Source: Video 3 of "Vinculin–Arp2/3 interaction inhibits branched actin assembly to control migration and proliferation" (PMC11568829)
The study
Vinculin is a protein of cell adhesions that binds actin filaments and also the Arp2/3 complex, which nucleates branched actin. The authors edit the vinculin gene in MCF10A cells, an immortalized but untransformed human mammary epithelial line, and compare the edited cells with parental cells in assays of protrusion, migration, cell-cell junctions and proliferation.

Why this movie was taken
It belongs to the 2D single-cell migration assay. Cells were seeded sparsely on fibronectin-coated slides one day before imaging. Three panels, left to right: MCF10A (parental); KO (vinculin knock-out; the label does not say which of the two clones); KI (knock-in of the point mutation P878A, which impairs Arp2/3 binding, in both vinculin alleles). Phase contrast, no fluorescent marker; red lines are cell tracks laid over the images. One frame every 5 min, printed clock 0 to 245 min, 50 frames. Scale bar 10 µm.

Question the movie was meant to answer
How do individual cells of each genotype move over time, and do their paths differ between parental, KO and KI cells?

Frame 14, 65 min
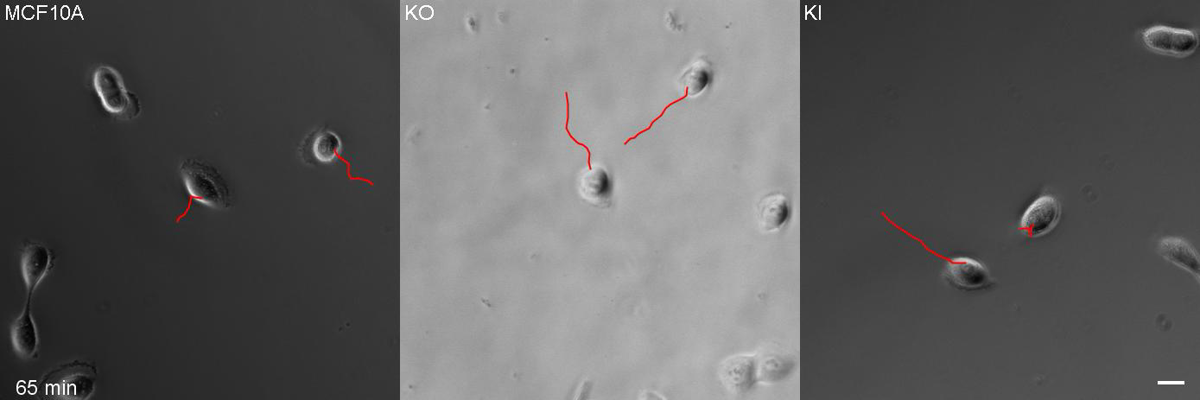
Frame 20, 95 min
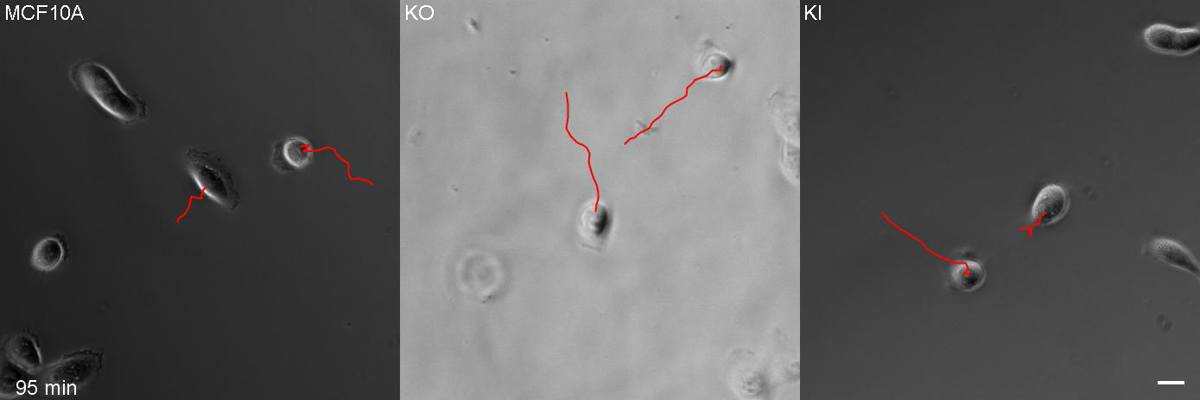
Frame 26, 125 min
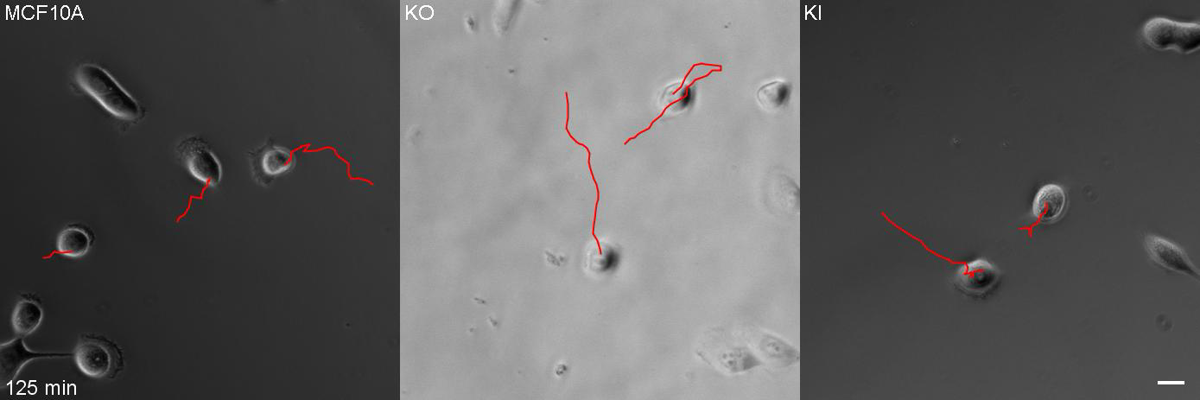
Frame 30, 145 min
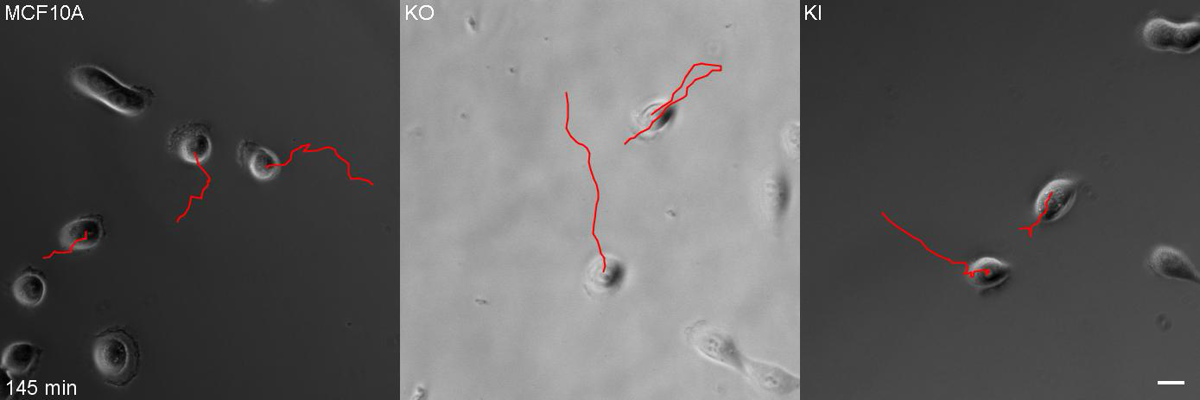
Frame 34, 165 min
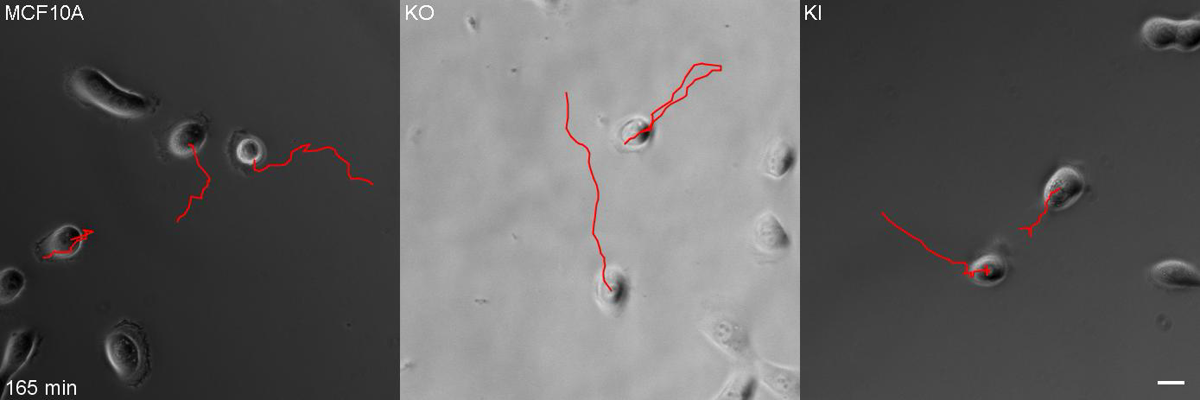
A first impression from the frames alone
A vinculin-null cell returns almost exactly along its own outbound path. Seen: after its pause (about 85-95 min) the cell turns round. Its return track then overlaps or repeatedly crosses the outbound one, offset by less than a cell width, over roughly 45 µm back to its start. The notes describe the reversal but not how closely the route is retraced. Known: epithelial cells can deposit matrix and leave footprints that guide later movement. Inference: the cell may be reading its own trail, which would give it a spatial memory that does not need vinculin. A simple front-rear swap with good directional persistence would also give a return close to the old line, so the small wiggles in the path are what matter.

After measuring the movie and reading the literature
A turned-back cell retraces a nearly straight path
One crawling breast epithelial cell lacking vinculin turned round and went back along almost the same line, but that line was nearly straight, a normal cell in the same movie doubled back without retracing so closely, and the movie cannot show whether the first cell was following a trail.

A vinculin-null MCF10A cell crawls up and to the right for about 90 min, makes a small loop, and comes back. This is one of two tracked KO cells, and one of seven tracked cells in the movie. The observation holds. The panel does not drift, and from frame 24 to frame 35 the cell body lies within 2.4 px of its outbound line, while the cell is about 37 px across. The authors' own track is looser: 4.7 px on average, 9.9 px at most. In the loop itself the two legs are up to 21 px apart. My first centroid figure was partly an artefact of the drawn red line; the extent measure I kept ignores red pixels.

Did the cell read its own trail? That would need a matrix stain, fresh against conditioned ground, and many reversals on curved paths. None can be had here. The first reader rightly said the small wiggles matter; they do not match (r about 0). The outbound stretch is straight to within 0.65 px, so retracing it needs only a good about-turn. At a stricter threshold the agreement worsens, so bends are below what the movie resolves.

The closeness itself counts against my reading of a plain reversal. When real track segments were laid from the same starting point, 0 of 208 came as close as the cell did by the extent measure. With the authors' track 13% did when the whole chord was aligned, and 2% when only the first 20 px were. The segments overlap, come from three tracks, are curvier, and the case was chosen afterwards, so I take this as support, not proof.

Against a trail: the cell runs about 50 px past its start, although overshoot is also part of the known footprint behaviour. The other reversing cell, a parental daughter, shows no unusual closeness (129 and 220 of 252 placements did as well). A linker-P878A cell in Video 1 turns about three times on shifted lanes. So about-turns are not special to vinculin loss, while close retracing was seen once.

The source figures plot trajectories, persistence, speed and adhesion, and I found no mention of retracing. Footprint memory is known: MDCK and Caco2 cells deposit fibronectin and laminin and reverse at the edge of visited ground. What is left as new is one vinculin-null case with its cause untested. The printed bar gives cells smaller and slower than the figures, so the 45 µm is unsafe.

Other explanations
1. Footprint attraction (42%). For: 0 of 208 placements as close; rejoins the old line after its loop; known in MDCK and Caco2. In frames 43-44 it reaches the other KO cell's old track (2.5-3.7 px), then runs 6-9 px beside it, while rounding up. Against: no visible trail or stain, no shared bends, ran past its start, ground seeded a day earlier; the other reversing cell in the movie shows no unusual closeness (129 of 252 chord-aligned and 220 of 252 first-20-px placements were as close).
2. Substrate anisotropy or older trail (about 4%). For: overshoot continues on ground whose history is unknown. Against: no line seen; the other KO cell moves on another axis.
3. Neighbour contact as trigger (not exclusive). A neighbour comes within roughly one to two cell widths at frames 21-23, no contact seen. It could explain the turn, not the route.
4. Drift or overlay artefact (about 2%). Drift excluded; overlay bias found in the centroid and removed.

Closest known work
PMC8257581 (opened), nearest: MDCK and Caco2 cells leave fibronectin and laminin footprints and reverse at the edge of visited ground, overshooting it; conditioning also frees 2D movement. Same: an epithelial cell on fibronectin going back over its path. Differs: cell lines, conditioned-substrate tests and staining. Left as new: one such return in a vinculin-null MCF10A cell, cause untested.
PMC10431708 (opened): fibroblast tracks guide cancer cells; adhesion to them did not need Talin1. Differs: another cell's tracks.
PMC2835765 (opened): MCF-10A alternates directional and re-orientation flights; passages read do not test retracing.
PMC3341393 (opened): keratinocytes deposit laminin-332 on trails; deposit, not return.

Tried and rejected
Centroid closeness, including 0 of 240 and 0 of 720 placements: withdrawn because the drawn line pulls the centroid; replaced by the extent test. Random-walk null with independent turns (P at most 0.001): rejected, real turns anticorrelate. Wiggle matching: no usable signal. First segmentations and the tip follower in a check failed. KO-specific reversal: rejected, a parental cell also reverses. Following the other cell's track: not accepted, the cell was rounding up.

